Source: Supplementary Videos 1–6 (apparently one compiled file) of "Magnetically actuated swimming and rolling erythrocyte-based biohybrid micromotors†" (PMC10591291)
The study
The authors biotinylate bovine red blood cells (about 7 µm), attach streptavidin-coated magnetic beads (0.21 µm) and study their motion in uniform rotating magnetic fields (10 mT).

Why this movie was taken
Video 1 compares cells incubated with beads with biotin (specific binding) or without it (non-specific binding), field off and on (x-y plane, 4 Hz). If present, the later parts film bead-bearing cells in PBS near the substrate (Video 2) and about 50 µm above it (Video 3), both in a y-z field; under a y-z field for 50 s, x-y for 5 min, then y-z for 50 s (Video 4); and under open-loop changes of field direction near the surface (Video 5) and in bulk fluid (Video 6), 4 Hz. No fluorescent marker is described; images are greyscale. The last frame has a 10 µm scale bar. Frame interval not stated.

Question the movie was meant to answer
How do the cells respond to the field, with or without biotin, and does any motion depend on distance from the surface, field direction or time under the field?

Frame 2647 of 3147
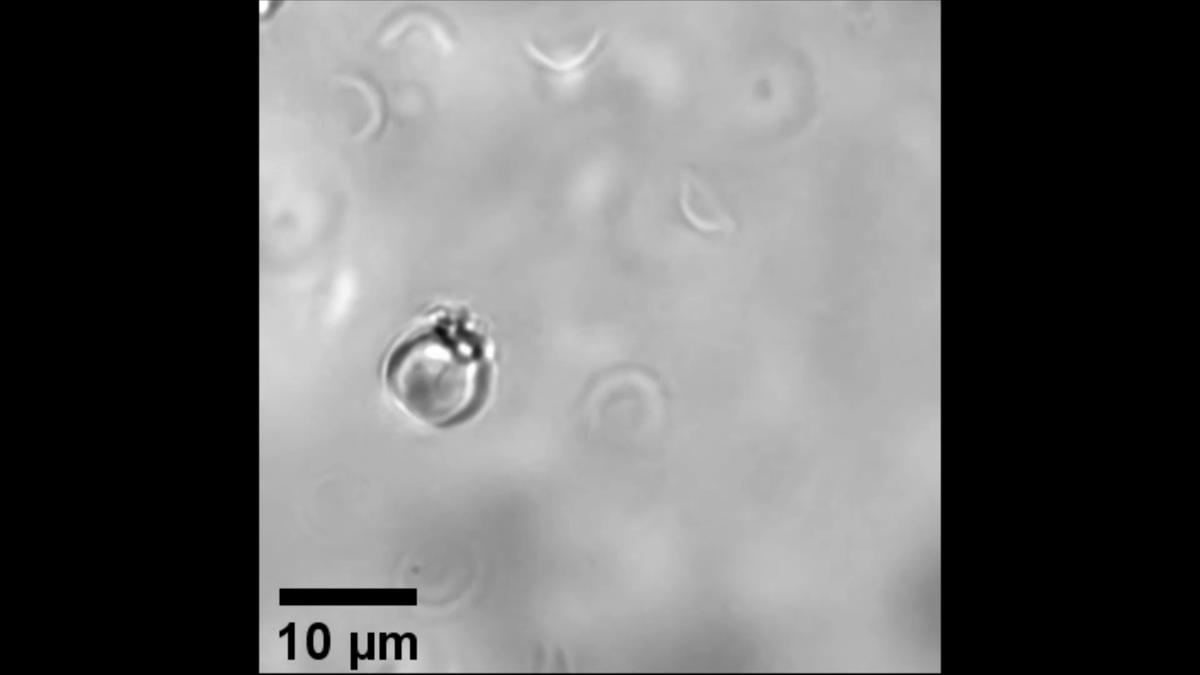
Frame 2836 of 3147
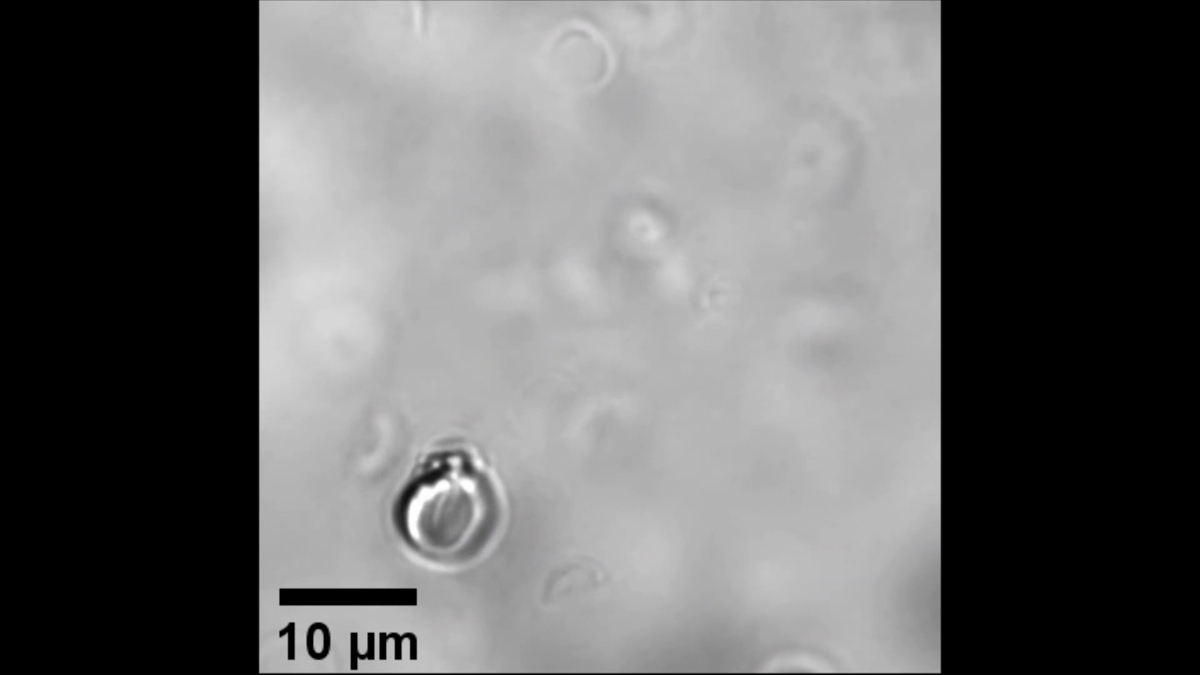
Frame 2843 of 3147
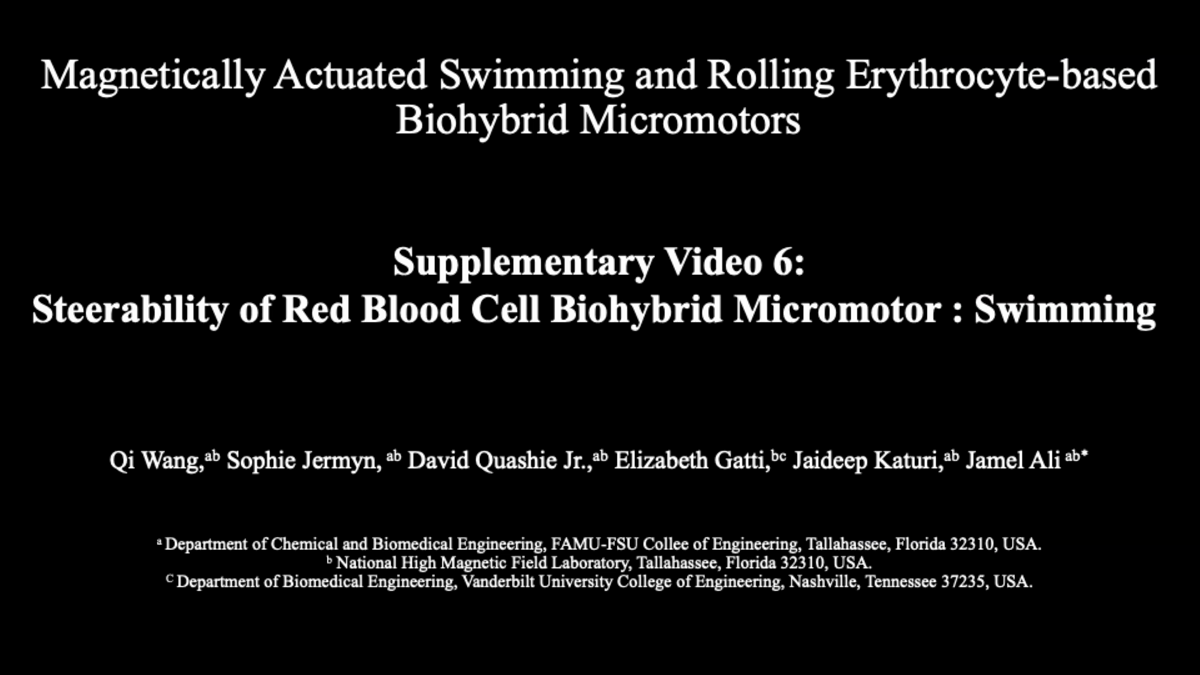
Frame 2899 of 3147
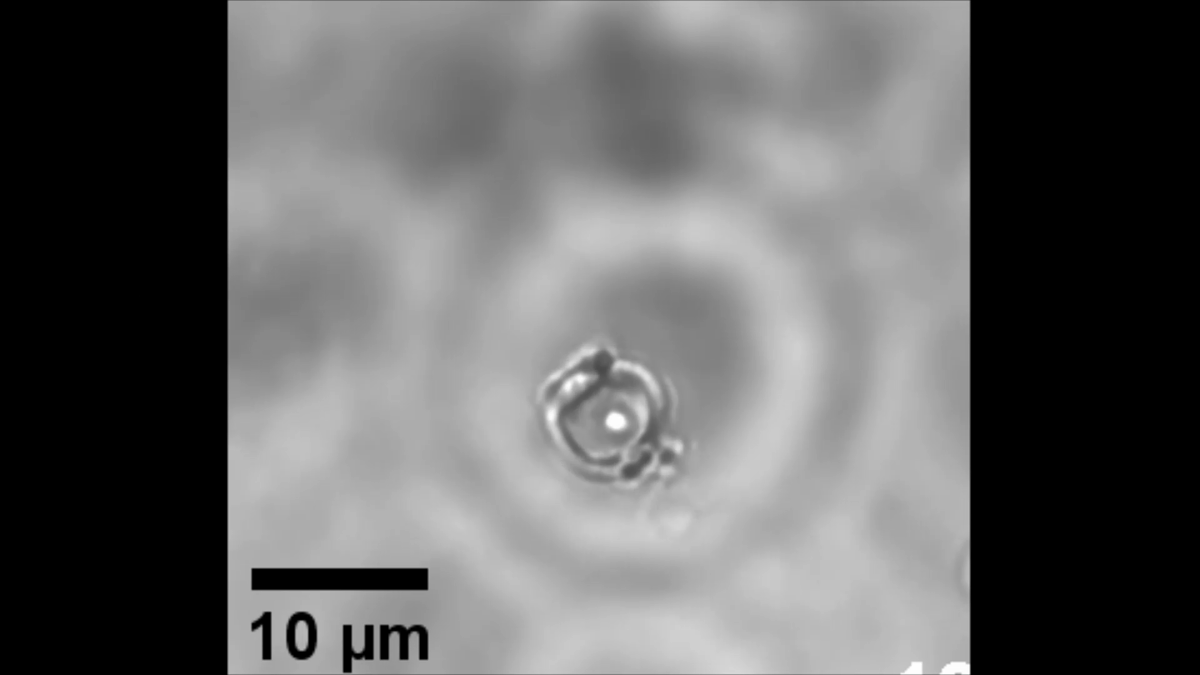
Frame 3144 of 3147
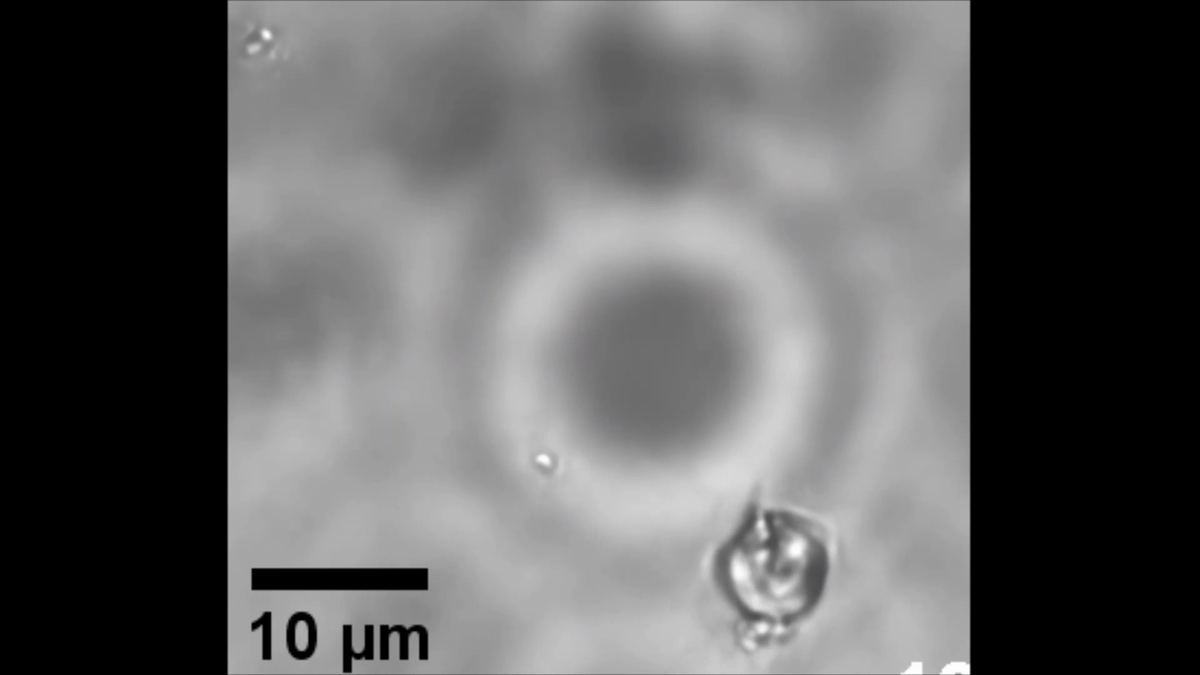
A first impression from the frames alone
Every steered leg is rotated clockwise from the image axes, whichever way the cell is heading. In the frames, the roller's upward leg leans right, its rightward leg leans down, its downward leg leans left and its leftward leg leans up, each by very roughly 8-11 degrees. The swimmer's four legs lean in the same sense, less evenly (one is nearer 30 degrees). The roller of Video 2, the bulk cell of Video 3 and the first roll of Video 4 lean the same way by about 10 degrees. A steady current would push opposite legs toward the same lab side, so it cannot produce this pattern. Two explanations remain. The camera may be turned about 10 degrees from the coil axes. Alternatively, a chiral cell-bead body may swim along its spin axis while it rolls, because reversing the spin reverses both rolling and chiral thrust and so keeps the offset on the same side of travel. The roller carries its bead patch on that right-hand side. If the cause is the camera, the sideways 'drift' in Videos 2 and 3 is partly an axis error, and the Video 3 run lines up with a field axis, which strengthens the case for swimming there.

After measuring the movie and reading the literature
Steered blood-cell roller veers to one side
One bead-coated red blood cell, rolled around a square by a rotating magnet, veers about 10 degrees to its right on all four sides; the camera angle seems too small to explain it and a slide along the spin axis fits best, but the cause was not tested.

A magnetic roller should travel at right angles to its spin axis. The first reader saw steered red cells leave that line to the same hand on every leg. For the one roller in Video 5 this is real: 4 of 4 legs turn clockwise by 8-15°, each with an error of 1-2°, and so do all 11 frame-to-frame steps. The sideways speed is 0.18 of the forward speed. Fitted drift and drift in the pauses are far smaller.

The cause was not tested: the film has no static-field calibration and no spin reversal. It does contain a rough ruler. Strings of beads and cells should line up in the plane of the rotating field. Four straight views lie 0-3° from the image axes, too little for the offset. Only one is from a horizontal leg, two bent or compact objects point 6-15° the other way, and cruder fits spread wider. Two free clumps in the down leg lean to the hand opposite the cell, which one camera angle cannot give; their positions are noisy, and a chain in the up leg leans slightly the cell's way. On balance the cell probably slides along its axis as it rolls (65%). Swimming and rolling speeds in the paper's Fig. 3a would give about 14° if combined. Chirality is not the only route: the bead patch stays on the right-hand pole, so a contact effect would look the same.

The one swimmer in Video 6 shares the sign but not a constant angle: its legs span 4-31° and its last leg changes from 1 to 23°. Fig. 4 shows which way the same field sequence rolls a cell, and the swimmer's sideways motion points that way on 4 of 4 legs. Leftover wall rolling would do this. A turned camera predicts the same signs, so only the uneven size favours rolling (55%); height was not measured.

The supporting clips are weak. In Video 2 free beads shift the same way as the cell. In Video 4 the first roll leans 8°, but its lateral rate is no larger than when the cell only spins, and the second roll of the same cell leans 0 to -5°. So "every leg, every clip" does not hold.

The paper plots the tilted tracks without comment and treats rolling and swimming as separate modes. Side-sliding rollers and wall-drifting swimmers are published for other bodies. What remains new is one bead-patched red cell with a same-hand offset on four headings.

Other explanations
1) Camera turned about 10°: for, one sign on 8 legs of 2 cells. Against, 4 straight chain views at 0-3°, two clumps leaning the other way, Video 4's second roll at -5 to 0°, uneven Video 6 legs. But only one horizontal chain view, and alignment may differ between clips. 15% as main cause in Video 5; 40% that it adds 1-3°.
2) Steady current: rejected as main cause in Video 5, 3%. Likely for Video 2 and Video 4's first roll, whose lateral rate is no larger than that of the same cell while only spinning (0.06 vs 0.096 px/frame), 70%; against this, that drift is gone in the second roll.
3) Contact or friction at the patch-bearing pole, not chirality: the patch stays on the right of travel on all 4 legs, so an effect blind to spin sense gives the same pattern. About 40% of the axial account. A perfectly axisymmetric patch in Stokes flow could not drift (established symmetry argument).
4) Flow from spinning neighbours: cannot be excluded; clumps share the field of view and Video 6 clumps moved inconsistently. 10% for Video 5.
5) Chance: 4 of 4 same sign has probability 1/8, but each offset is 5-17 standard errors from zero; under 2%.

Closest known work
NEAREST, opened: PMC6187912, lotus-root fibre swimmers rolling on the floor move forward across the spin axis with a small side-slide along it. Same decomposition as the Video 5 reading; different body, no blood cell.
PMC5691125, opened: a three-particle swimmer drifts perpendicular to its axis near a wall and shows no visible side drift away from it. Same as the Video 6 reading; different body.
PMC11926103, opened: planar roller-swimmers leave open-loop paths, blamed on disturbances and magnetisation variation; no fixed-hand offset in the passages read.
PMC9321327, opened: soft rollers leave steered paths through body deformation.
PMC10591291, source, opened.
Left as new: a same-hand offset on four headings for one bead-patched red cell. Eight open-access searches found no report of that; they do not cover closed papers.

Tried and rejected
Whole-chain intensity moments (pulled by background and image edges) were replaced by flank centring; bright-peak fits scatter from -5 to +3° on the four straight chains because stray peaks enter. Automatic dot detection locks on to old track knots, so Video 6 corners were read by eye. Patch direction was too variable to separate 0 from 10°. Video 6 clumps were inconsistent between legs. Video 4 tracking in a check stuck on the old trail after the first roll and is discarded; a check replaces it. A check crashed and was redone as a check. My first draft gave Video 4's second roll as clearly reversed and Video 5's holds as still; both are now narrowed.

